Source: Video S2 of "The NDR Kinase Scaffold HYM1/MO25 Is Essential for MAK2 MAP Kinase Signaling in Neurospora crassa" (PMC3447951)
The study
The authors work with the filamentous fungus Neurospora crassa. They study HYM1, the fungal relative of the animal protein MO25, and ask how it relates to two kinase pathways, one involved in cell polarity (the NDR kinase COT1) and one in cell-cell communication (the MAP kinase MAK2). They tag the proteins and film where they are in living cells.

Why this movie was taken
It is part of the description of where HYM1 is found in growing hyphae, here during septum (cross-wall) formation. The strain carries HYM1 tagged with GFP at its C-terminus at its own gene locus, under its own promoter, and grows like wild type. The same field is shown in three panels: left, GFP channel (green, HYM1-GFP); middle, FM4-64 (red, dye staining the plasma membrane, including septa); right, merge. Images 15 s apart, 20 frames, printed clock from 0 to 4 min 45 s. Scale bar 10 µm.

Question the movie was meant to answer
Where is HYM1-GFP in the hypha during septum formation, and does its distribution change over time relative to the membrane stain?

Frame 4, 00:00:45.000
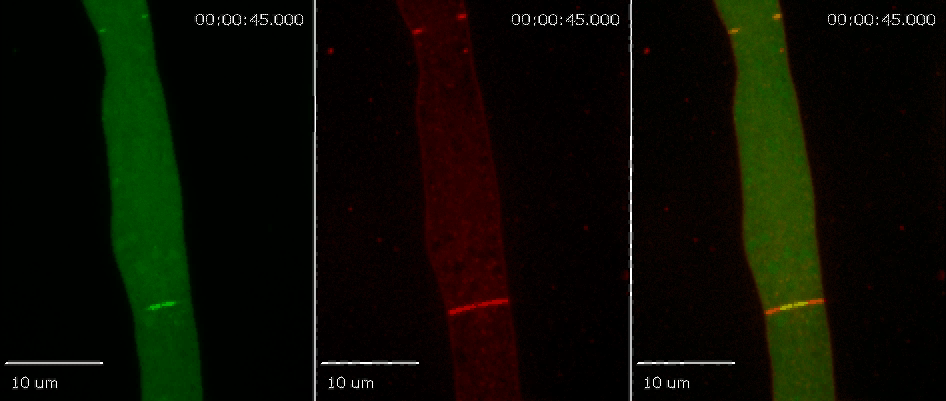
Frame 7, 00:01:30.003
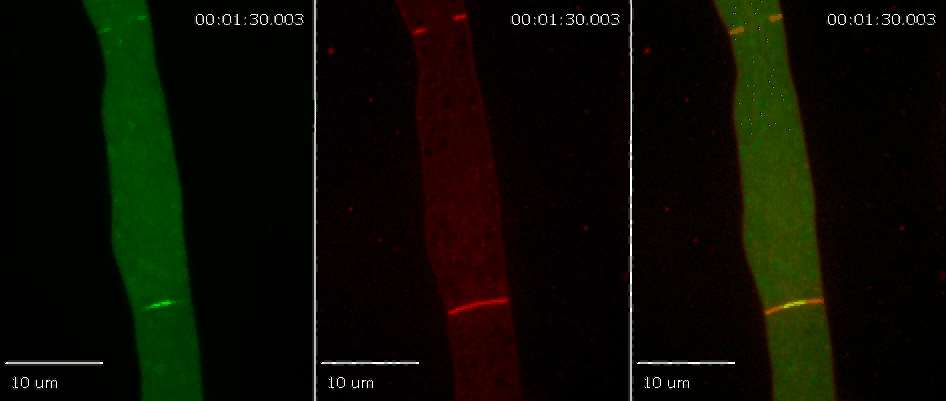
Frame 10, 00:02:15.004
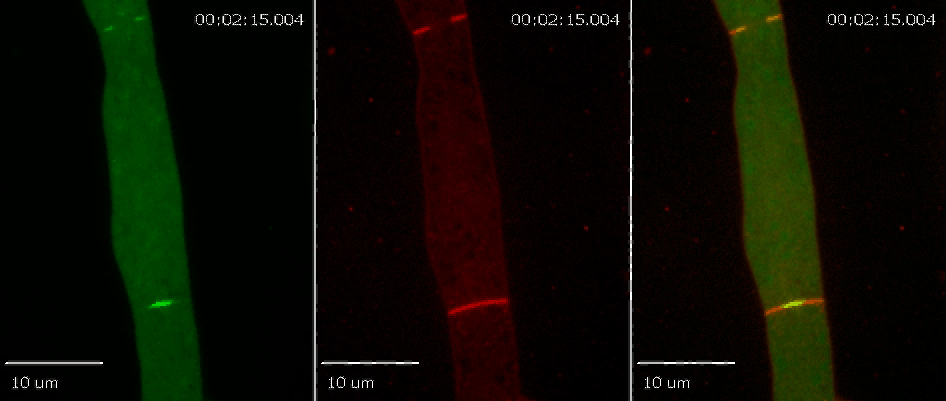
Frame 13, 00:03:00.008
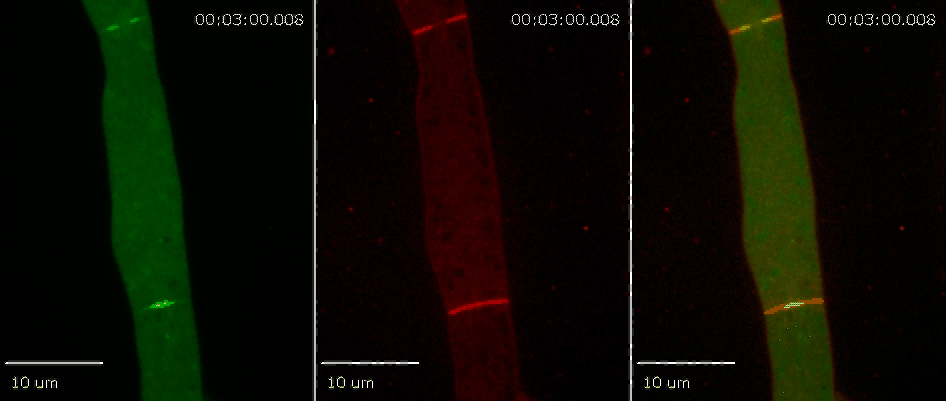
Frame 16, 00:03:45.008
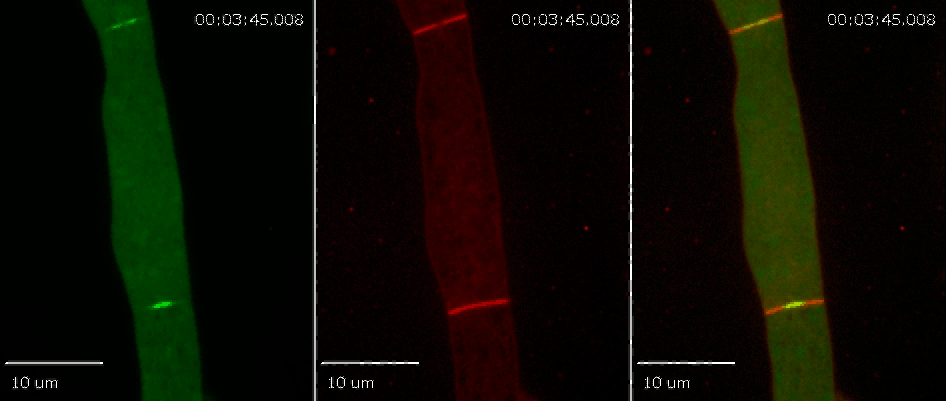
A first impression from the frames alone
HYM1 keeps drawing inward after visible membrane closure and persists as a central bar. Frames: FM4-64 spans the lower hypha by about 0:45 to 1:00. The two HYM1 bars then still merge, shorten from about 2.6 to 2.0 µm and fill their centre, and the bar remains to 4:45. The upper septum begins the same step after its own closure. Established: formin and myosin of the ring disappear when a Neurospora septum is complete, while BUD-4 covers the inner half of finished septa (PMC4011870). Inference: HYM1 belongs to a post-constriction, pore-maturing zone and is not only a ring passenger. The bar is wider than the 50 to 500 nm known for ascomycete pores (PMC5519613), so HYM1 may mark a disc of inner septum and not just a pore rim.

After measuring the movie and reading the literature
Scaffold protein HYM1 stays around finished septal pore
In two of two fungal cross-walls filmed in one hypha, the scaffold protein HYM1 narrowed further after the membrane looked closed and stayed mid-wall, where the authors already said it gathers.

A Neurospora cross-wall grows inward as a ring and stops with a small pore. The first reader noticed that HYM1-GFP goes on narrowing after the membrane dye appears to span the hypha, and then stays.

First, what could not be tested: no ring marker was filmed with HYM1, no septum was seen face-on, and the film ends 3:45 after the first closure. A separate post-constriction step, and disc against ring, are therefore untested.

What is seen holds in two of two HYM1 septa, both in one hypha. In the lower one the FM4-64 gap is gone by 1:00, yet the GFP bar shortens from 2.4 to 1.5 µm by 4:45. Its signal rises relative to cytoplasm while its uncorrected sum stays flat. The upper septum narrows from 2.7 to 2.0-2.1 µm, in four frames only. Blur across the septum is 0.41-0.46 µm, so the breadth is real.

The meaning is more modest. HYM1 already forms a band about 0.8-1.2 µm deep behind the advancing edge while the septum is open. Two such bands meeting give the 2-2.5 µm bar, and the outer border then catches up. With this blur, a gap below about 0.25 µm would pass as closed, so constriction may simply be finishing around an unseen pore.

Some measurements cut against a tidy story. The centre does not fill steadily: its dip is shallowest at frame 10 and deeper later. That late dip is still shallower than a simple annulus model predicts, which leaves a disc open. Slowing at closure is clear in one septum only.

Of the other movies, MAK2 (two septa), MEK2 (one) and weakly NRC1 (one) end narrower than at closure, but MAK2 lower and MEK2 re-widen partly. An already closed MEK2 septum shows no trend, and COT1 is too dim to measure. The behaviour is not peculiar to HYM1.

The source paper already says that HYM1 rings constrict and accumulate around the pore of completed septa; Figs 1 and 5 add no widths or timing. The proposed function is in print for this pathway: COT-1 labels mature pores, and the pathway may govern the end of constriction. BUD-4 and BUD-6 also stay, and fission-yeast MO25 becomes a disc.

So the observation is confirmed, persistence is already reported, and the residue is a measured width and lag in two septa: low interest.

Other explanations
1. Solid disc over the inner septum, with extra post-constriction recruitment (about 15-20%). For: bar far exceeds blur; septal/cytoplasmic ratio rises; late dip is shallower than the toy annulus; fission-yeast Pmo25 becomes a disc (PMC12803953). Against: two maxima persist in both panels, though the tilted line's pixel staircase or compression could produce them. Not separable in a side view; uncorrected septal sum is flat, so recruitment is not shown.

2. Contractile-ring remnant that would disappear later (about 10%). For: formin reaches the innermost third and then disappears; 1.5-2 µm is 25-33% of this septum; the film ends 3:45 after closure, and the upper septum 45 s after. Against: no decline relative to cytoplasm; the source and another paper place the pathway at mature pores. The deciding test, a co-filmed ring marker, was not run by anyone here.

3. Blur, drift, bleaching or display artefact (<5%). Against: 0.41-0.46 µm transverse width; FM line fixed; second septum agrees in direction. Compression does corrupt frames 13-14. A slow focus change that shortens a chord of a ring is not fully excluded.

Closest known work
NEAREST: PMC3447951 (source, opened by keyword): same protein and movie; ring constricts and accumulates around the pore of the completed septum. Left as new: only the measured width (2.4 to 1.5 µm) and its continued narrowing after FM closure, in 2 septa.

PMC4011870 (opened): BUD-4 covers the inner half of the finished septum and stays; formin reaches the innermost third, then disappears; tropomyosin, myosin and fimbrin also disappear. Same geometry, different proteins.

PMC3998894 (opened): COT-1, HYM1's partner kinase, arrives after constriction starts and labels the mature pore; the authors suggest the MOR pathway may regulate 'termination of constriction and proper pore formation/maintenance'. This is the proposed interpretation.

PMC3265482 (opened): BUD-6 follows the leading edge, concentrates around the pore, persists >4 h.

PMC3804505 (opened): DBF-2, SID-1 and CDC-14 go from ring to pore.

PMC12803953 (opened): fission-yeast MO25 protein Pmo25 goes ring, washer, disc and outlasts its NDR kinase Sid2. Same family; complete septum without a pore.

Not available: PMC4617822. Not opened: PMC5519613, so the 50-500 nm pore size is unverified here.

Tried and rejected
Checked bleaching (septal/cytoplasmic ratio rises, uncorrected sum flat), saturation (none), lateral blur (0.41-0.46 µm), threshold choice (50%, 30%, second moment) and the merge panel. Frames 13-14 have colour corruption and are not relied on. The first MAK2 lower-septum profile missed the septum and was repeated. COT1 width rejected as noise. Rejected as too strong: 'fills its centre' (a dip of 0.75-0.84 remains and is deeper than at frame 10); 'same step' at the upper septum as a rate (4 frames, right direction only); general slowing at closure (1 of 2 septa).

